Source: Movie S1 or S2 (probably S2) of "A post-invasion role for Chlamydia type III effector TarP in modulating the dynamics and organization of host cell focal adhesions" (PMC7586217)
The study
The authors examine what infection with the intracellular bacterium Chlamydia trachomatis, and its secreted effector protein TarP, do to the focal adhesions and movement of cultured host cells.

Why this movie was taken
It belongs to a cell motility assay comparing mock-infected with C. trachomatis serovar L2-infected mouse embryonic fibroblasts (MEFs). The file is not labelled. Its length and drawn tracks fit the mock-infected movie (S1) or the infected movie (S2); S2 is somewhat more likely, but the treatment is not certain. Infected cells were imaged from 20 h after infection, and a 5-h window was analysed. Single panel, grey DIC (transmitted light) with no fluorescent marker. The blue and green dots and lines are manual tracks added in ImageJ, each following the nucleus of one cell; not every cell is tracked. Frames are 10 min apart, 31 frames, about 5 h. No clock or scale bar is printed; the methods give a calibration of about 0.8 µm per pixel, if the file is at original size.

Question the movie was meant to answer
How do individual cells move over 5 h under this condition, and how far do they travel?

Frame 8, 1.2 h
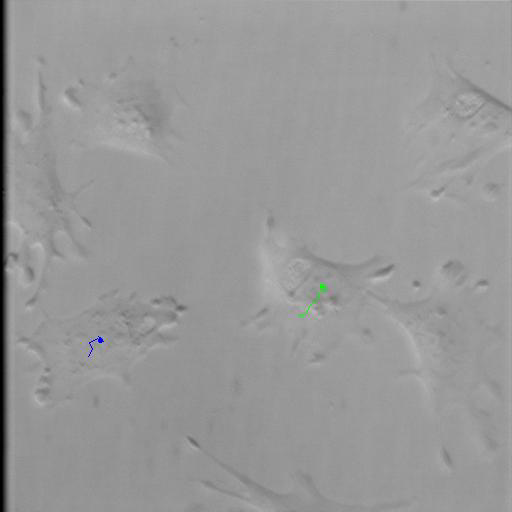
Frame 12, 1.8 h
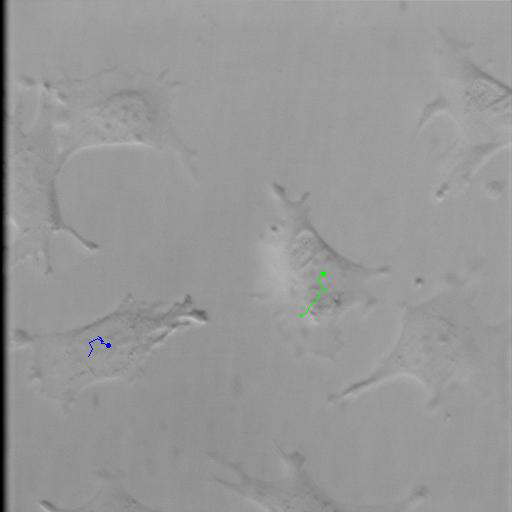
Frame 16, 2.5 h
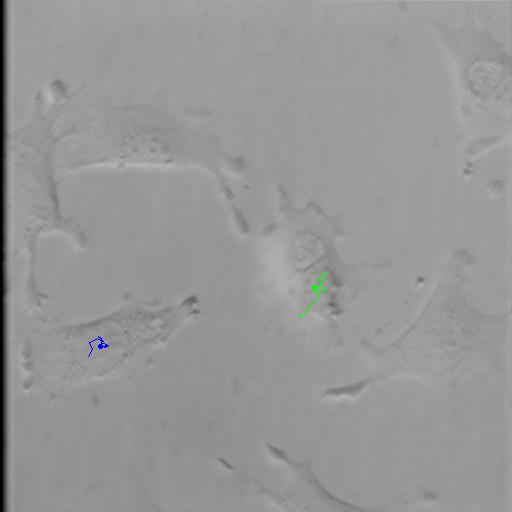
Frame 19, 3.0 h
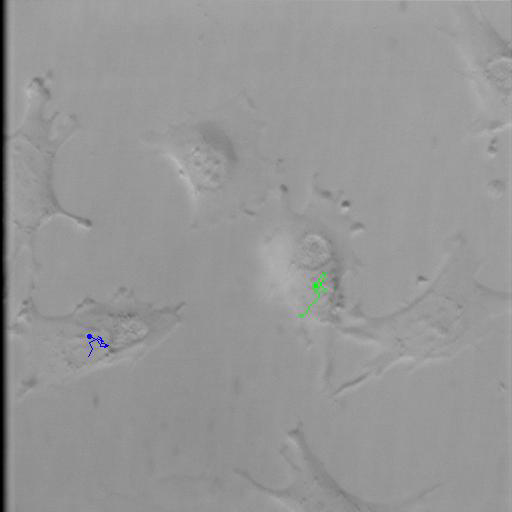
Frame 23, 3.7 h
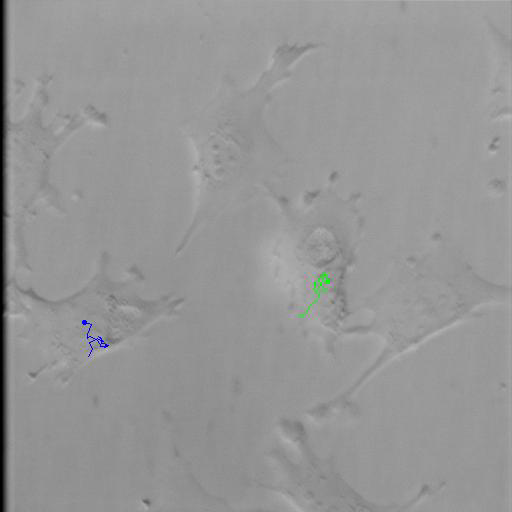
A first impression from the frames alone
The granular oval flattens when the nucleus presses forward and rounds up when it slips back, like an internal force gauge. Seen: from about 1.0 to 2.2 h, as the tracked body advances, a straight dark line separates it from the oval. When the track slips back at 2.3 h the line is lost and the oval becomes nearly round, staying so through about 4.0 h. During the final run from 4.3 h it flattens again and becomes a crescent with a sharp dark interface. The notes describe only the last deformation; the earlier one and its recovery suggest the shape change is reversible and follows nuclear advance. Established: inclusions are wrapped in cytoskeleton and sit beside the nucleus near the centrosome. Inference: a deformable inclusion ahead of the nucleus may be compressed by it, acting as a buffer or obstacle to nuclear movement. Rotation of a non-spherical oval, flattening of the cell or two apposed nuclei in a binucleate cell could look similar, so this is one cell and moderate confidence.

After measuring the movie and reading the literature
Probable Chlamydia compartment changes shape in crawling cell
In one crawling infected mouse cell, a granular body that is probably the compartment holding Chlamydia went from round to D-shaped, back to round and then to a thin crescent, but whether the nucleus, the cell's edge or both squeeze it is untested.

First, what is missing. The cell-margin explanation needs margin distance measured frame by frame, and the nuclear explanation needs a visible nucleus; neither was done. Cause is therefore inferred.

The movie is very probably the infected one: its green track ends where an infected track ends in Figure 8A, and tracks in the other five-hour movie match mock endpoints.

The granular oval is probably the inclusion. Its texture is mostly rearranged every ten minutes (median correlation 0.67), like a similar body in the upper-right cell (0.66), while spotted, nucleus-like bodies persist (0.93, 0.82), with some overlap between single values. It also enlarges, though its area falls again in the crescent. No stain proves identity.

The shape cycle is seen in one of three cells with such a body. Aspect ratio is about 0.9 at the start, 0.66 with a straight face from 1.2 to 2.2 h, 0.87 from 2.7 to 4.0 h, and 0.39 as a crescent after 4.5 h. No stage shift or whole-frame focus change occurs, but a local height change at 2.3 h is possible, because area and contrast jump there. The reader's timing is slightly off: flattening starts by about 0.5 h, and rounding follows the slip gradually.

The nuclear account fits one of two flattenings. In the final run the dot moves about 7 px per frame and the gap shrinks to 10 px. Elsewhere aspect ratio and advance are unrelated, mean speed is equal in D and round phases, and the oval is round at 3.5 h with the dot back near its 2.2 h position. Some uncorrected correlations of thickness or curvature with nuclear movement point the reader's way, partly through shared geometry. A nuclear contribution stays open.

Crowding between nucleus and cell margin is my preferred account, at about 50%. By eye, a concave margin lies against the D-shaped oval, a wide lamella ahead of the round one, and a narrow strip ahead of the crescent. The second cell has a straight face under a straight margin and is rounder later. But the final flattening begins with lamella still ahead, and the second cell is already round at 2.2 h with its margin close. The margin alone does not explain every frame. DIC shading may also govern how dark the line looks.

The paper reports only tracks, velocity and distance. The nearest opened work describes cytoskeletal scaffolds around inclusions. What remains new is one reversible shape cycle in one cell; 'force gauge' goes beyond it.

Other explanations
1) Nucleus as sole driver (first reader). For: 1 of 2 flattening episodes (final run, gap to about 10 px, 7 px/frame); retreat at f14-15 precedes rounding; nominal thickness and curvature correlations. Against: no aspect-ratio correlation outside the final run, equal mean speed in D and round, round with dot back at its f14 position. About 20% as main driver throughout; about 65% that it contributes to the final crescent.
2) Local height, spreading or focus change. For: contrast and area jump at f14-15; area falls in the crescent. Against: no whole-frame change; concave outline persists 4 frames. About 15%.
3) DIC shading with rotation or tilt. For: the dark line has the same orientation in both cells, across the apparent shear axis. Against: the traced outline changes and becomes concave. About 10% as whole explanation; likely affects line visibility.
4) Oval is a nucleus, tracked body the inclusion. For: a crescent beside a round body is the classic look of an indented nucleus; some oval persistence values are nucleus-like (0.82-0.84). Against: median persistence in both cells, growth, and authors say they tracked nuclei. About 8%. Rivals overlap.

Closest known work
Nearest opened: PMC5710305 (passages), a review: actin and intermediate filaments associate with the inclusion increasingly from about 20 h and are needed for its integrity. Same: inclusion tied to cytoskeleton at this stage. Left as new: a reversible shape cycle followed in 1 migrating cell.
PMC9927245 (passages): actin scaffolds at about 32-40 h cross-linked by alpha-actinins stabilise the inclusion. Differs: later; no migration or shape cycle in passages read.
PMC6627020 (not opened; abstract): nucleus deforms and recoils in confined migration. Differs: nucleus, pores, no infection.
PMC7586217 (source, passages): inclusions beside nuclei, reduced motility, no shape.
Ten searches found no paper on this shape cycle; titles and abstracts only.

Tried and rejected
Aspect ratio, thickness, face curvature and solidity against nuclear step, oval step, closing speed, distance and gap, lags -2 to +3: no consistent aspect-ratio link outside the final run; gap correlates with aspect ratio in the opposite direction to compression for f1-24 (-0.49, p 0.018). Stage shift or whole-frame focus jump: rejected. Nuclear identity of oval: disfavoured. Simple green threshold was unreliable, replaced by dot localisation.

